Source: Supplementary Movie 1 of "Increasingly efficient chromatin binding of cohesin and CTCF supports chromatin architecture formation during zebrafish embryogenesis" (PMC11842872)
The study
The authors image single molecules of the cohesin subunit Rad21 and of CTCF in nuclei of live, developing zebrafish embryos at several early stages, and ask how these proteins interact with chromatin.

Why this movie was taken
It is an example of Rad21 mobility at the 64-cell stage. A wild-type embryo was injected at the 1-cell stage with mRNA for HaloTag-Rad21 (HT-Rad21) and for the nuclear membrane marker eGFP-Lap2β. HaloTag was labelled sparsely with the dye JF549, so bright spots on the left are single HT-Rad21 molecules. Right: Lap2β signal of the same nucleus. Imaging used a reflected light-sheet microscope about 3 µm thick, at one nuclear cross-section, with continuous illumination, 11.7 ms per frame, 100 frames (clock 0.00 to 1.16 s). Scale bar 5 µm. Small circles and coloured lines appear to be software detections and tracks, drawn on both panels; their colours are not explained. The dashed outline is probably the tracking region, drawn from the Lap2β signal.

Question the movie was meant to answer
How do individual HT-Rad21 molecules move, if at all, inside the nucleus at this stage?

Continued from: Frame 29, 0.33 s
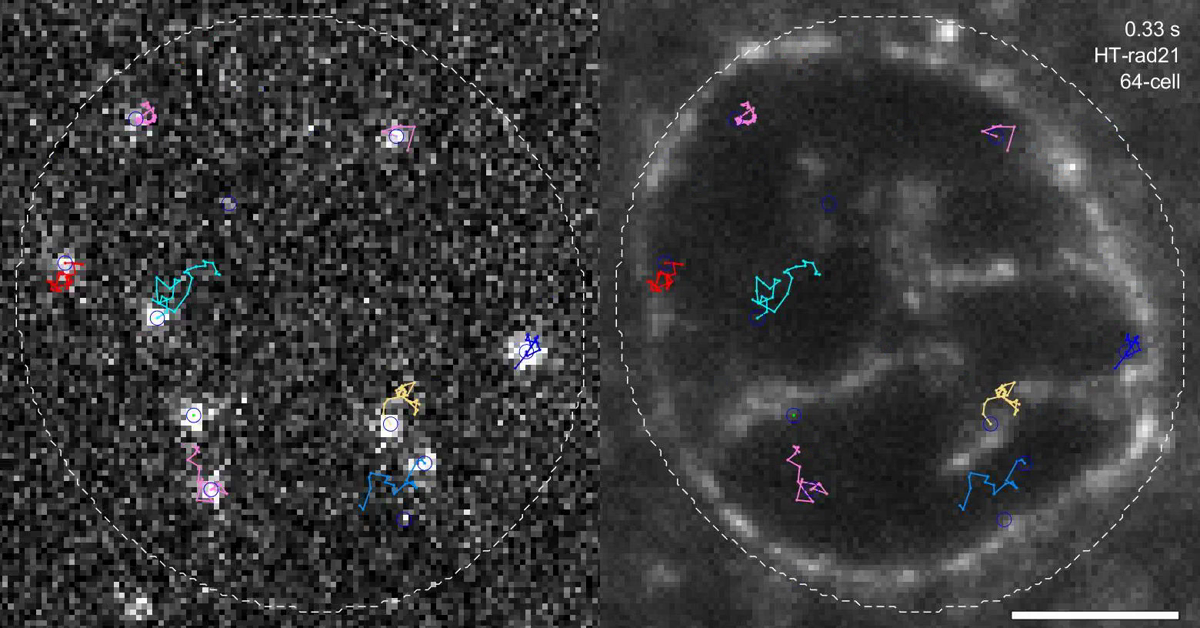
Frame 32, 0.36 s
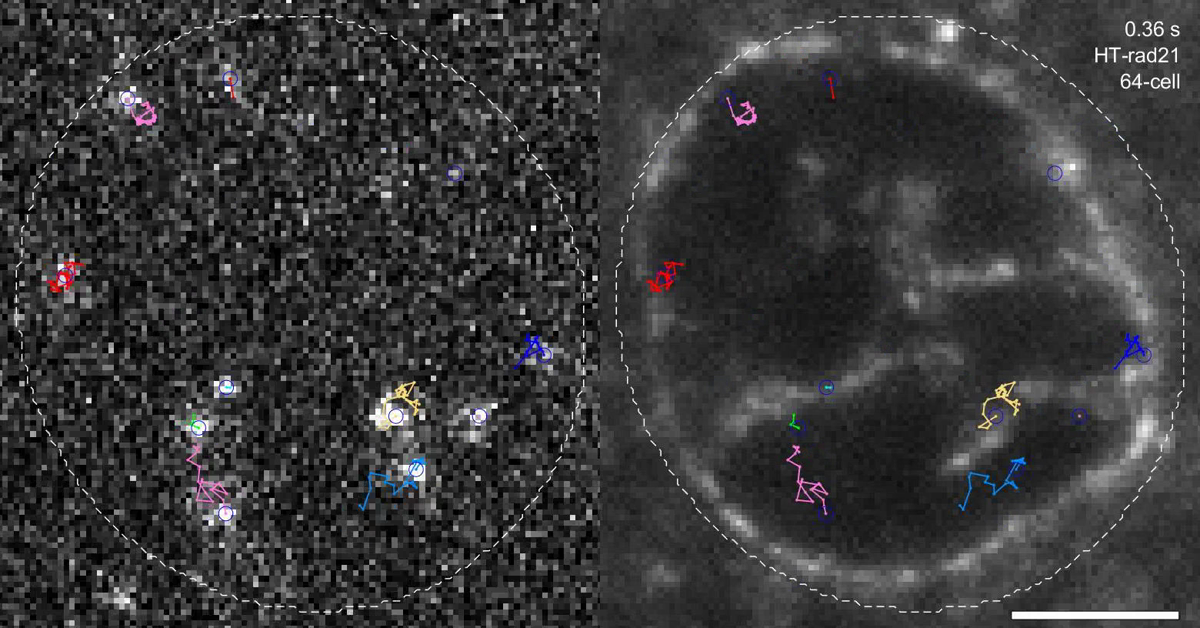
HT-Rad21 keeps trading slow phases for wandering ones, against one dim molecule that does neither. High in the upper-left chamber, detections are only intermittent, but signal persists at the same site, now about 0.35 s after it was first seen, so long chromatin contact is well supported there.

The lower-right molecule extends its pause, staying within about 0.4 µm, and the newer one below the central Lap2β partition takes compact steps of 0.1-0.25 µm. That fits brief chromatin contact, although slow diffusion of a cohesin-sized complex over so few exposures could look similar. Its lower-left neighbour leaves its small area and moves about 0.8 µm toward the rim. The molecule near the short partition slows to about 0.2 µm per exposure, then broadens and shifts back almost 0.6 µm, perhaps by moving faster or through an overlapping neighbour.

At the central partition, diffuse signal becomes a compact spot by 0.35 s that hardly moves at 0.36 s. In the right-hand chamber, a smear also condenses by 0.36 s. Both could be molecules slowing or entering focus; one or two exposures cannot show binding. The left-chamber molecule dims and vanishes, through bleaching, blinking or leaving the section.

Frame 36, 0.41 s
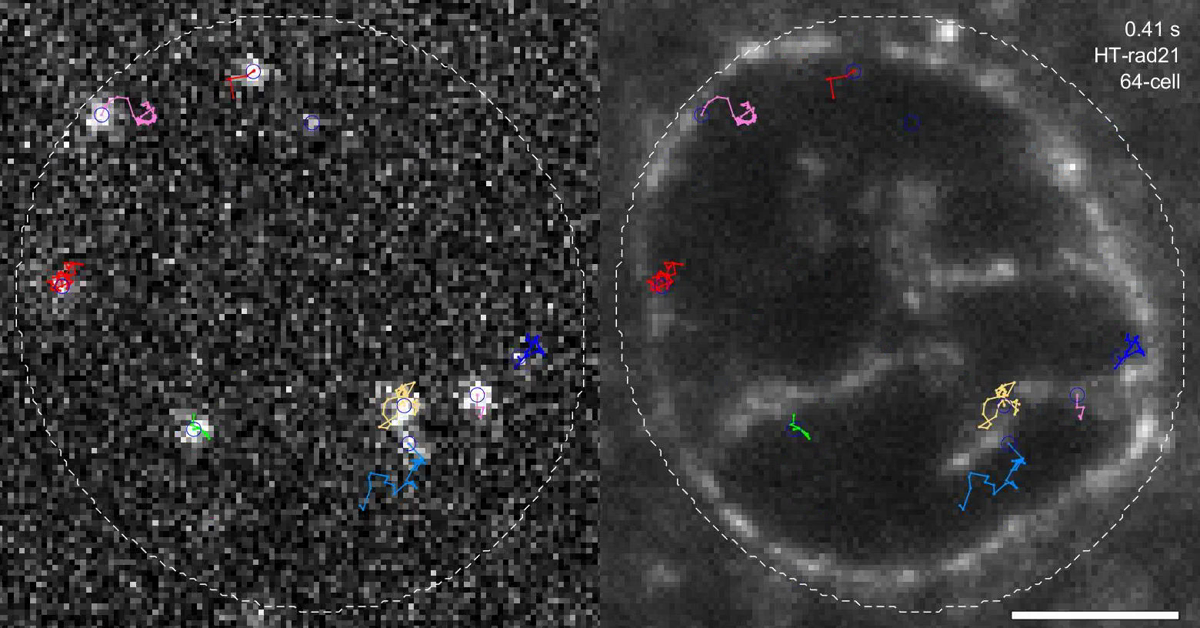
Most bright HT-Rad21 molecules again hold only briefly. The lower-right molecule ends its pause of roughly 0.1 s by moving about 0.3 µm and then 0.6 µm toward the short partition. This fits release from a transient chromatin contact better than stable loading, though slow diffusion could do the same. The molecule near that partition does the opposite: it comes back to within about 0.4 µm of the small area it left earlier and slows to under 0.2 µm per exposure. Such a return suggests local trapping or repeated contacts, but chance remains possible.

The spot at the central partition dims and is gone by 0.39 s, so it gives no support for capture. In the right-hand chamber, the condensed smear proves to be a compact but moving molecule, drifting about 0.6 µm, as expected for one in focus and diffusing slowly.

At the upper-left envelope, a molecule moves about 1 µm outward onto the Lap2β rim; so short a run cannot show transport. The left-rim molecule still shifts only about 0.2 µm, remaining locally confined, though whether by chromatin or the envelope is unclear.

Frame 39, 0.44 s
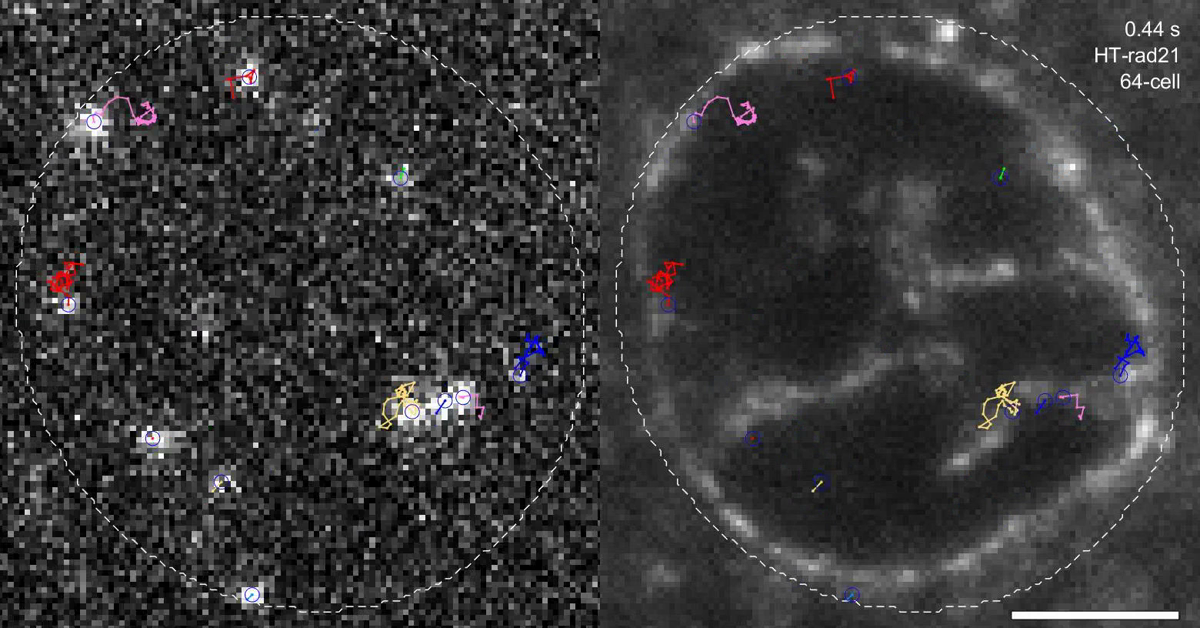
HT-Rad21 gives its clearest switch from slow to fast motion in the lower-left chamber. The molecule below the central Lap2β partition shifts about 0.1 µm by 0.42 s, then about 0.55 µm and 0.8 µm toward the left rim. Its track breaks at the last step, but the old spot is gone, so this is probably one molecule. Release from a transient chromatin contact fits, although two similar steps cannot exclude chance diffusion.

The lower-right molecule also loses its track. A smear, then a spot, suggest it covered about 1.7 µm in three exposures, passing the molecule near the short partition. That one stays within about 0.3 µm, supporting local trapping, but the right-hand chamber molecule drifts close too, and identities in this overlapping row are uncertain.

The left-rim signal shifts about 0.6 µm along the envelope, so its confinement is loosening. The molecule on the upper-left rim slows to about 0.3 µm in total, giving no support for outward transport.

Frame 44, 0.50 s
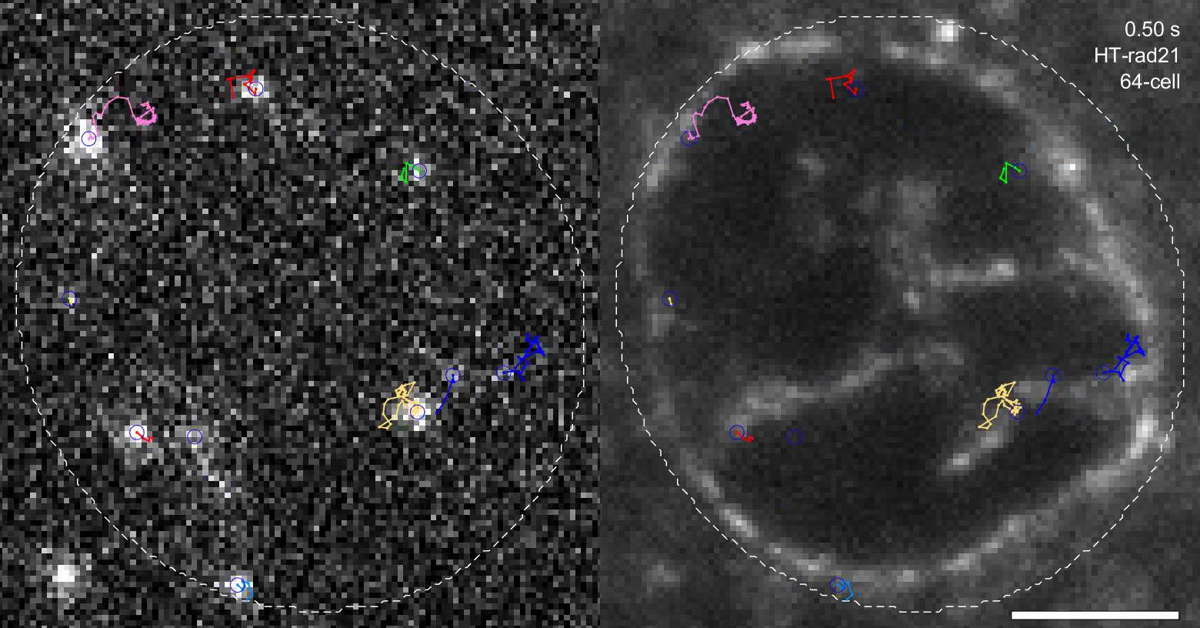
HT-Rad21 shows both extremes of mobility side by side in the lower-left chamber. The molecule that had just jumped toward the left rim slows to steps of about 0.1-0.2 µm, as if making a new brief contact, though chance slow diffusion remains possible. Its neighbour, compact at 0.48 s, gives way to a smear and then a faint streak about 2 µm long by 0.50 s. That is what a freely diffusing molecule should leave within one exposure, although two overlapping molecules could also produce it.

Near the short partition, the crowded row resolves into three molecules. The long-lived one stays within about 0.2 µm, strengthening local trapping or chromatin contact; the other two fade or disappear by 0.50 s, leaving their dwell unknown.

After one 0.4 µm step, the molecule on the upper-left envelope stays within 0.2 µm for about 0.05 s, so something may hold it there, not necessarily chromatin. The left-rim molecule vanishes; faint detections nearby from 0.49 s may be its return or noise.

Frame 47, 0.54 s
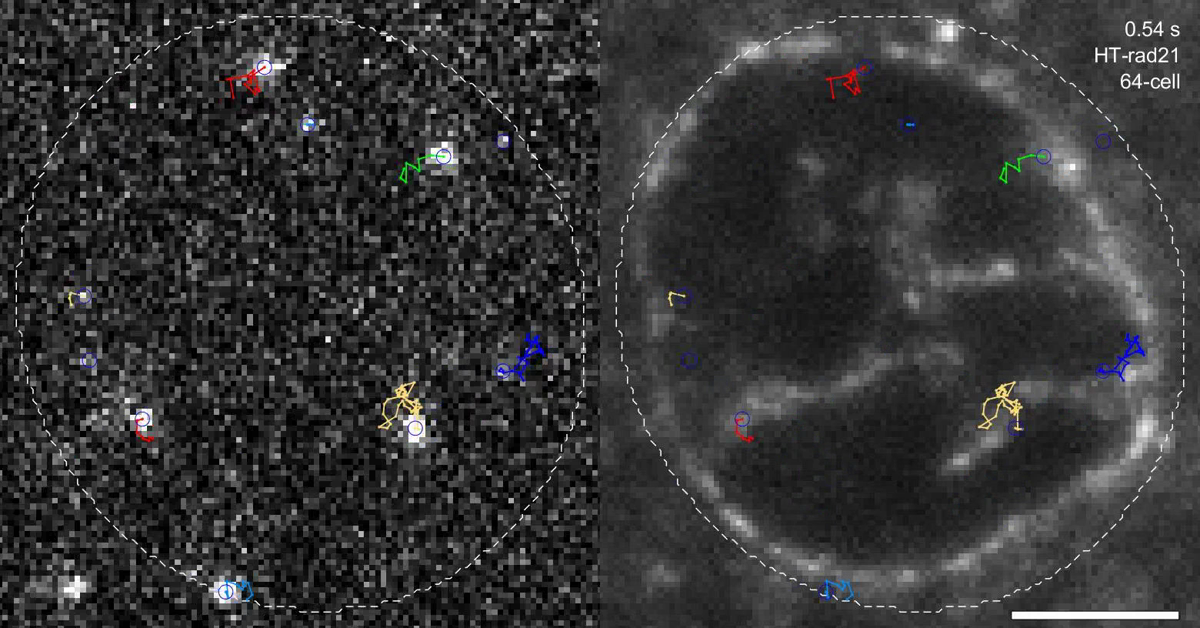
HT-Rad21's dim bound-like molecule, in the upper part of the upper-left chamber, is detected in successive exposures again from 0.51 s and stays within about 0.1-0.2 µm. Signal has been present there through nearly every exposure since 0.01 s, so this is probably the same molecule after about 0.5 s and not a newcomer. Its average position has shifted by only about 0.3 µm since the start, as slowly moving chromatin could produce.

Others are held only loosely. The molecule near the short partition steps about 0.5 µm by 0.51 s, then stays within roughly 0.2 µm, favouring repeated brief contacts or local trapping over stable loading. The lower-left molecule hardly moves until 0.51 s, then drifts about 0.4 µm toward the central Lap2β partition. Two molecules in the upper nucleus move about 0.65 and 0.85 µm toward the envelope in moderate steps, as slow diffusion allows.

The upper-left envelope molecule holds position, dims and is lost by 0.54 s, so bleaching, defocus or detachment could end its dwell. The lower-left streak vanishes after one exposure, supporting a fast molecule. The faint left-rim spot persists, so it is probably not noise.

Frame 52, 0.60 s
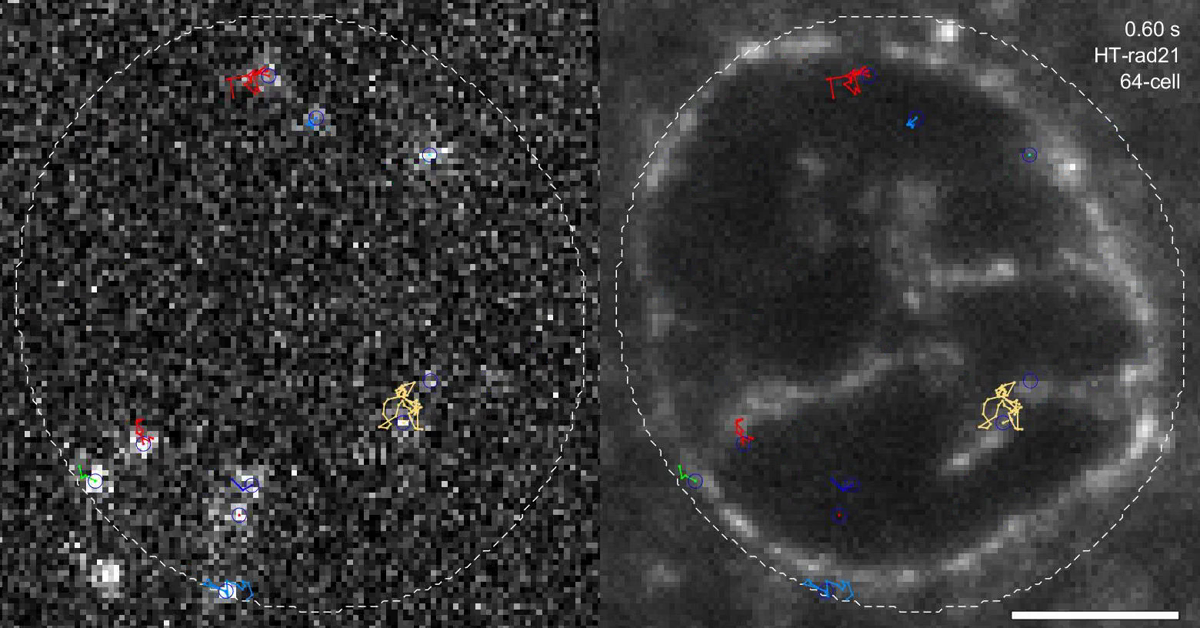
HT-Rad21's dim bound-like molecule keeps its site, now for about 0.6 s. In the upper part of the upper-left chamber it stays within roughly 0.1-0.2 µm through 0.58 s, then appears shifted by about 0.3 µm at 0.60 s. Its signal is weak enough that localization error can produce such a shift, so this is poor evidence for a loosening chromatin contact.

Near the short partition, the long-lived molecule stays within about 0.4 µm before dimming sharply, through defocus, blinking or bleaching. The lower-left molecule retraces about 0.75 µm away from the central partition in small steps, so its approach showed no lasting attraction. Near the upper-right envelope, the bright signal reaches the rim, then reappears about 0.8 µm inward, probably one diffusing molecule turning back, although the track breaks.

Two signals about 1 µm apart emerge in the lower chamber, blurring at 0.58 s and sharpening again, as expected for mobile molecules near focus. Another appears at the lower-left Lap2β rim; its brief inward shift cannot show nuclear import.

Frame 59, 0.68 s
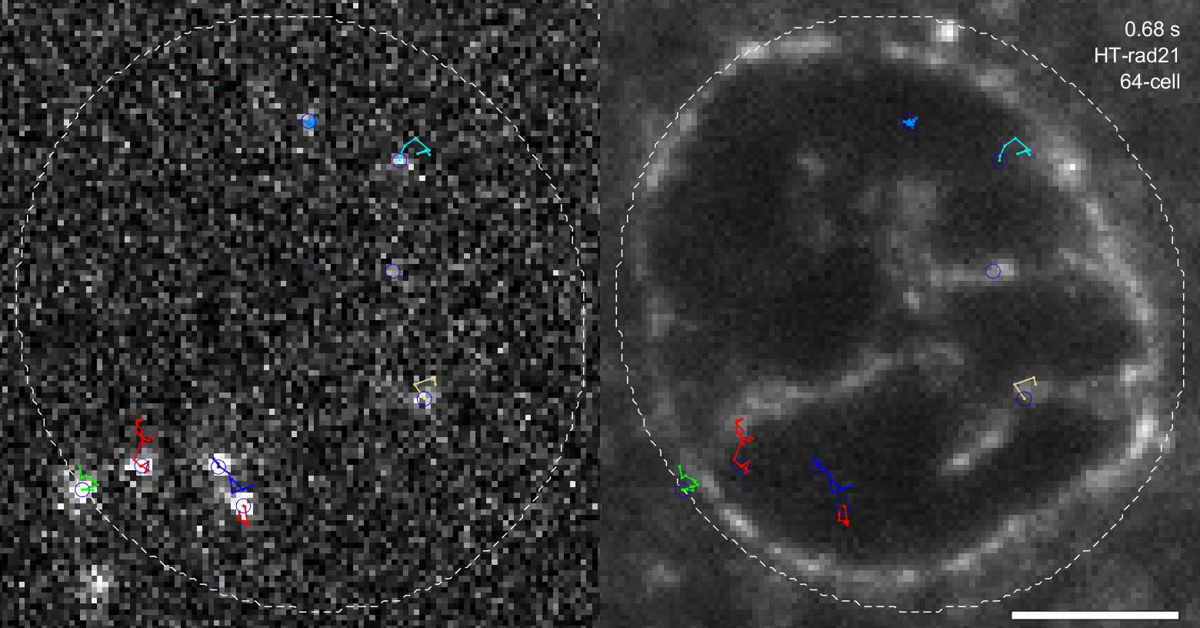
HT-Rad21's dim bound-like molecule has now held its site for about 0.67 s, far longer than any bright molecule's pause. In the upper part of the upper-left chamber it stays mostly within 0.2-0.3 µm and returns from its 0.3 µm shift, which favours jitter or localization error around a chromatin contact that may still be intact.

Mobile molecules surround it. In the lower chamber, one travels about 1.4 µm by 0.66 s, then stays within 0.2 µm; the lower-left molecule steps about 0.5 µm at 0.62 s before slowing similarly. Brief contacts or chance pauses in slow diffusion both fit. Near the upper-right envelope, a molecule curves inward by about 0.9 µm.

The long-lived molecule near the short partition is lost after 0.63 s; a signal by 0.64 s about 1.3 µm away could be it or a newcomer. The molecule at the lower-left rim drifts back outward, giving no support for import.

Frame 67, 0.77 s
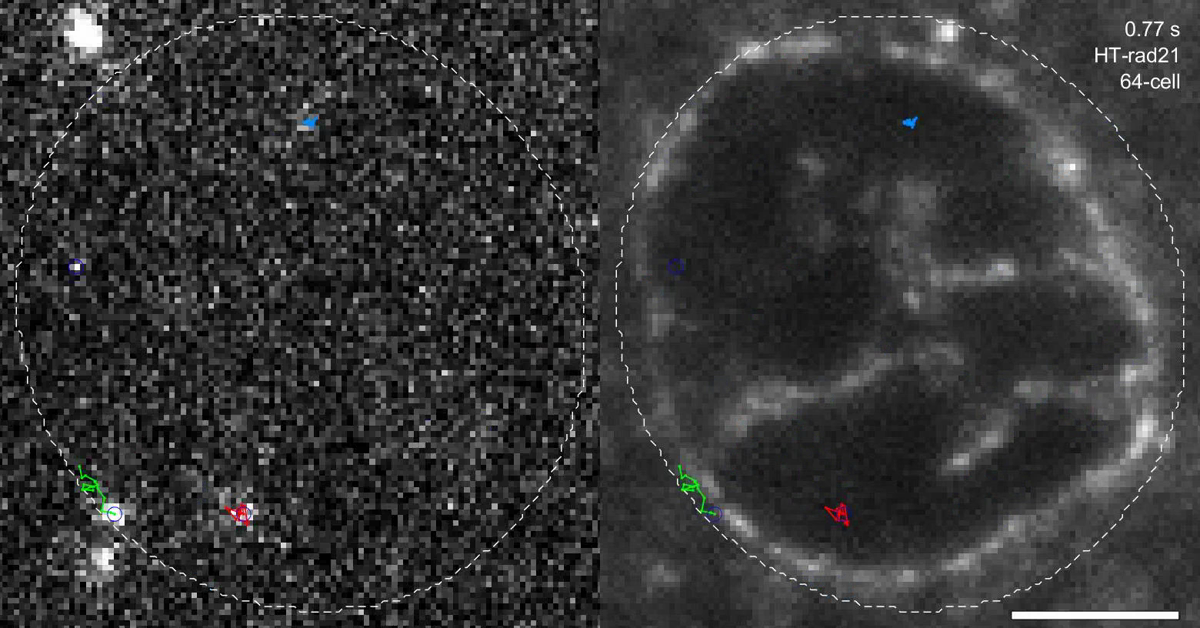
HT-Rad21's dim bound-like molecule in the upper part of the upper-left chamber is still at its site at 0.77 s, although no detection is marked then. Its signal has stayed within roughly 0.3 µm for about 0.76 s, which strengthens chromatin binding but cannot reveal its full residence time.

Elsewhere, mobile molecules are disappearing. The two in the lower chamber overlap around 0.71-0.73 s, then separate to about 1.3 µm, so their meeting shows no lasting association; one is gone by 0.76 s. The survivor jiggles within about 0.6 µm, as if loosely trapped or diffusing slowly. The upper-right molecule vanishes and only brief faint detections remain near the short partition, through bleaching or leaving the section.

The lower-left molecule steps about 0.75 µm toward the rim, then is lost beside the rim molecule, making their identities uncertain. The remaining signal slides about 1 µm along the envelope's outer side, so it may be cytoplasmic.

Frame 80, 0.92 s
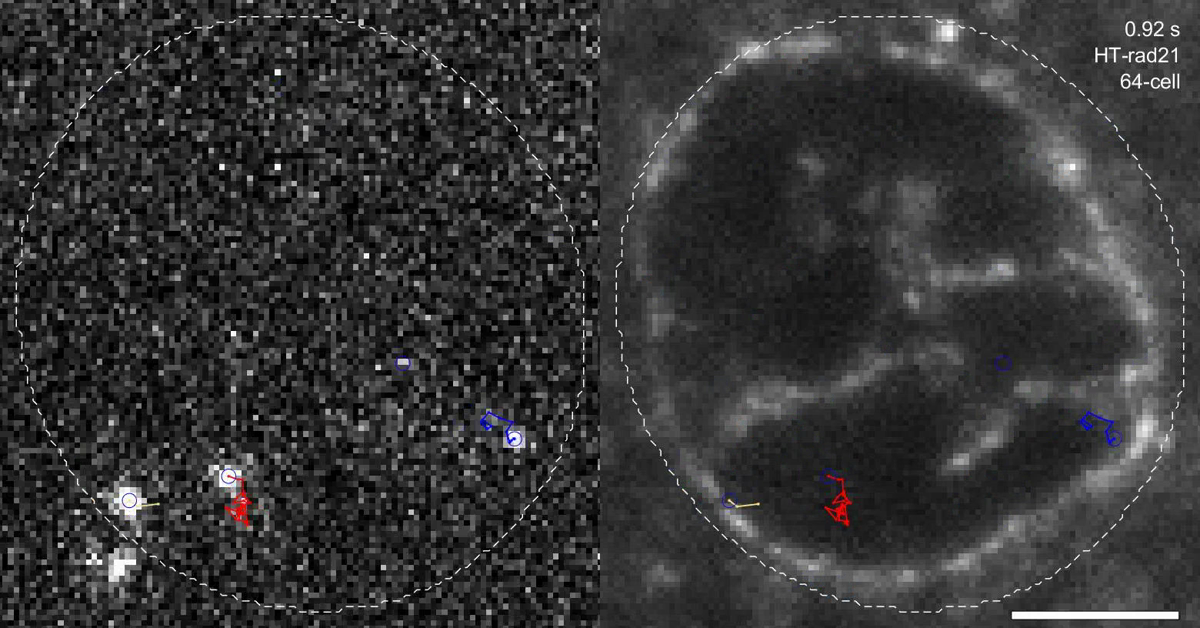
HT-Rad21's bound-like molecule outlasts almost every other nuclear signal. In the upper part of the upper-left chamber it is too dim to be marked after 0.80 s, but signal averaged over successive exposures still sits at the same site up to 0.92 s. Its dwell is therefore at least about 0.9 s, while the brighter survivors show only temporary confinement.

In the lower chamber, the surviving molecule jiggles within about 0.7 µm through 0.88 s, then moves about 1 µm toward the central partition by 0.92 s. Release from local trapping or repeated brief contacts fits, although slow diffusion may simply have carried it on. Similarly, a molecule in the lower-right chamber stays within about 0.5 µm from 0.78 to 0.84 s, then drifts roughly 1 µm toward the envelope.

The former lower-left rim molecule moves farther out, beyond the dashed outline, then fades, supporting its cytoplasmic reading. A new molecule appears inside that rim by 0.90 s and steps about 0.8 µm outward onto it, too briefly to indicate export.

